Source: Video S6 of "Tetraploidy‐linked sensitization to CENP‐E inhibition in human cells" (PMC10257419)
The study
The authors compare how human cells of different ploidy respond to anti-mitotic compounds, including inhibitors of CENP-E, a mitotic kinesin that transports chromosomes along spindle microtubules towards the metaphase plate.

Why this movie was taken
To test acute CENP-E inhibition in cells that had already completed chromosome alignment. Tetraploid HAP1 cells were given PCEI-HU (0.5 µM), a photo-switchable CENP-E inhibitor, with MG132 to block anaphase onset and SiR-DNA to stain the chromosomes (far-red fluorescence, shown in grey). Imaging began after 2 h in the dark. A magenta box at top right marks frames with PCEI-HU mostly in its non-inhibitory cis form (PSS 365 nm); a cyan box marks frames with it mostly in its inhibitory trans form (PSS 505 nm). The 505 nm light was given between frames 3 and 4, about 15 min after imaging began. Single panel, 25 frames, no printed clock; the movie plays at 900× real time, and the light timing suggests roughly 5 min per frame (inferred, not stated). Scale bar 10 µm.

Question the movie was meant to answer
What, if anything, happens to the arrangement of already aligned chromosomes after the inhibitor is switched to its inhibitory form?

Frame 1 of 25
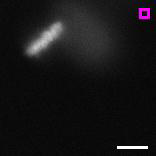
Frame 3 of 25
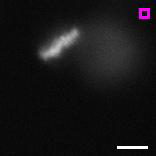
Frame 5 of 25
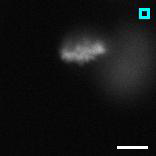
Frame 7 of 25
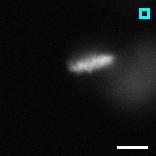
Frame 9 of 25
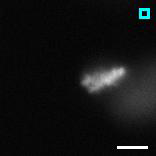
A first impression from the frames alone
Plate turning becomes much larger from the first frame after the inhibitor is switched on. Seen: before the switch the plate turns only about 2-7° per step. From frame 3 to 4 it turns roughly 15-20°, and later steps include swings of about 60° (13-14), 40° (18-19) and 35° (19-20). The chromosomes stay in one plate throughout, so this is not the scatter-then-rotate order reported for cohesion fatigue in HeLa cells. Established: cortical dynein pulling on astral microtubules can rotate a metaphase spindle. Inference: CENP-E inhibition, the light dose, lengthening MG132 arrest or loose attachment of the rounded cell could each be the cause. With only two pre-switch intervals and one cell, coincidence is a serious alternative. A motor thought of for congression also restraining whole-spindle motion would be unexpected.

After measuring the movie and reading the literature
Plate turns more later; cause not shown
In one arrested cell the intact chromosome plate turned more in the two hours after a motor-blocking drug was switched on than in the ten minutes before, but with two baseline steps, another drug-treated cell staying calm and undrugged cells also turning, the drug cannot be named as the cause.

What cannot be tested comes first: the movies hold no MG132-arrested control with DMSO, cis-only drug or light alone, and no label of poles or cortex. The cause of the turning is therefore untested, and everything about the switch rests on one cell with two baseline steps.

What is seen is real. The plate turned 6° and 1.5° before the switch, 14° across it, and later up to 58° in a step. With tilt included, 21 of 22 later steps exceed the larger baseline step. In the image plane the contrast is weaker: 4 of 19 later low-tilt steps do not exceed it, and the turning falls back to 1-2° soon after the switch. The largest swings start 40-45 min later. The plate stays in one piece.

A neighbouring cell offers a partial clue. The plate and the line to the neighbour drift by similar amounts over frames 1-8. I first read this as two cells rolling together, but the individual steps do not match, and the 14° turn at the switch happened while the neighbour axis moved only about 2°. Rolling does not explain that step. From frame 10 the plate clearly turns relative to the neighbour, whether as a spindle within the cell or as the whole cell.

Other cells point both ways. Against a drug effect: the S5 tetraploid with active drug has a calm plate (median 4.9° per step against 15.5°); in Fig. S6D one of two active-drug cells hardly turns, and two of two DMSO cells turn by tens of degrees, judged by eye at four times. For it: plates tumble in two of two GSK-923295 movies, so three of four inhibited movies show tumbling, and the two cis-only cells in Fig. S6F turn modestly. Long arrest is mixed with drug in the GSK movies, and the two DMSO movies give just six valid steps.

The paper measures loss of alignment, not rotation; the turning is visible in its Fig. S6D, probably in this very cell. The nearest paper opened, PMC3149067, reports rotation after chromosome scattering in arrested HeLa cells, and mild rocking in 35% of cohesion-stabilised cells keeping a plate. What remains new is a larger turn of an intact plate in one tetraploid HAP1 cell.

Ordinary intermittent rotation with a quiet baseline remains my best guess (about 68%), followed by lengthening arrest (12%), CENP-E loss (10%) and light (8%). The authors' existing recordings, at least 44 aligned cells per condition, could decide between them.

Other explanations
(a) CENP-E inhibition frees spindle rotation, about 10%. For: order in time, 3 of 4 inhibited movies tumble, cis-only cells calmer. Against: S5 and the PCEI-HU trans diploid calm, DMSO cells turn. S3 and S4 confound drug with long arrest. (b) Lengthening arrest or early loss of cohesion, about 12%. For: turning grows with time; rocking of intact plates is reported in arrested HeLa (PMC3149067). Against: no scattering seen here before rotation. (c) 505 nm light (35 s) or handling, about 8%. For: 14° step at the switch, and DMSO cells in S6D, drawn as irradiated, turn more than cis-only unirradiated cells. Against: fall to 1-2° within 10 min. The Methods mention irradiation only of PCEI-HU cells while the S6D scheme draws it for both, so DMSO light exposure is not certain. (d) Imaging artefact, about 2%: plate shape and angle are plain in the frames and field drift cannot rotate the plate; no formal duplicate-frame test was run.

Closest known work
Nearest opened: PMC3149067. Same: extended metaphase arrest, including proteasome or CENP-E inhibitor, with spindle rotation; 35% of cohesion-stabilised cells that kept a plate showed mild rocking. Differs: HeLa, no acute switch, full rotations after scattering. Left as new: only large turning of an intact plate without scattering in one arrested tetraploid HAP1 cell, with no established cause. PMC6597755 (opened): cites tracking of spindle movements in unperturbed human cells and guidance by retraction fibres; no CENP-E test in the passages read. PMC6240335 (opened): Plk1, cortical dynein and orientation; different perturbation. PMC11693568 (word search only): no match for rotation or orientation. PMC3865054 and PMC6122980 not available. Searches in checks gave no CENP-E rotation paper among titles and abstracts shown.

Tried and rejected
My first reading that early turning is co-rolling with the neighbour is withdrawn as an explanation of step 3-4: levels share a trend but steps do not correlate (about -0.1, from a check values). Net drift of frames 1-8 may still include rolling. Tilt as the whole cause rejected: the minimum-3D estimate still gives larger late steps. Jump in cell movement at the switch: none seen. S5 as a timing replicate: not usable, prometaphase. A check failed on greyscale files and was replaced by a check. In S3 and S4, exclusion of near-face-on frames understates tumbling.

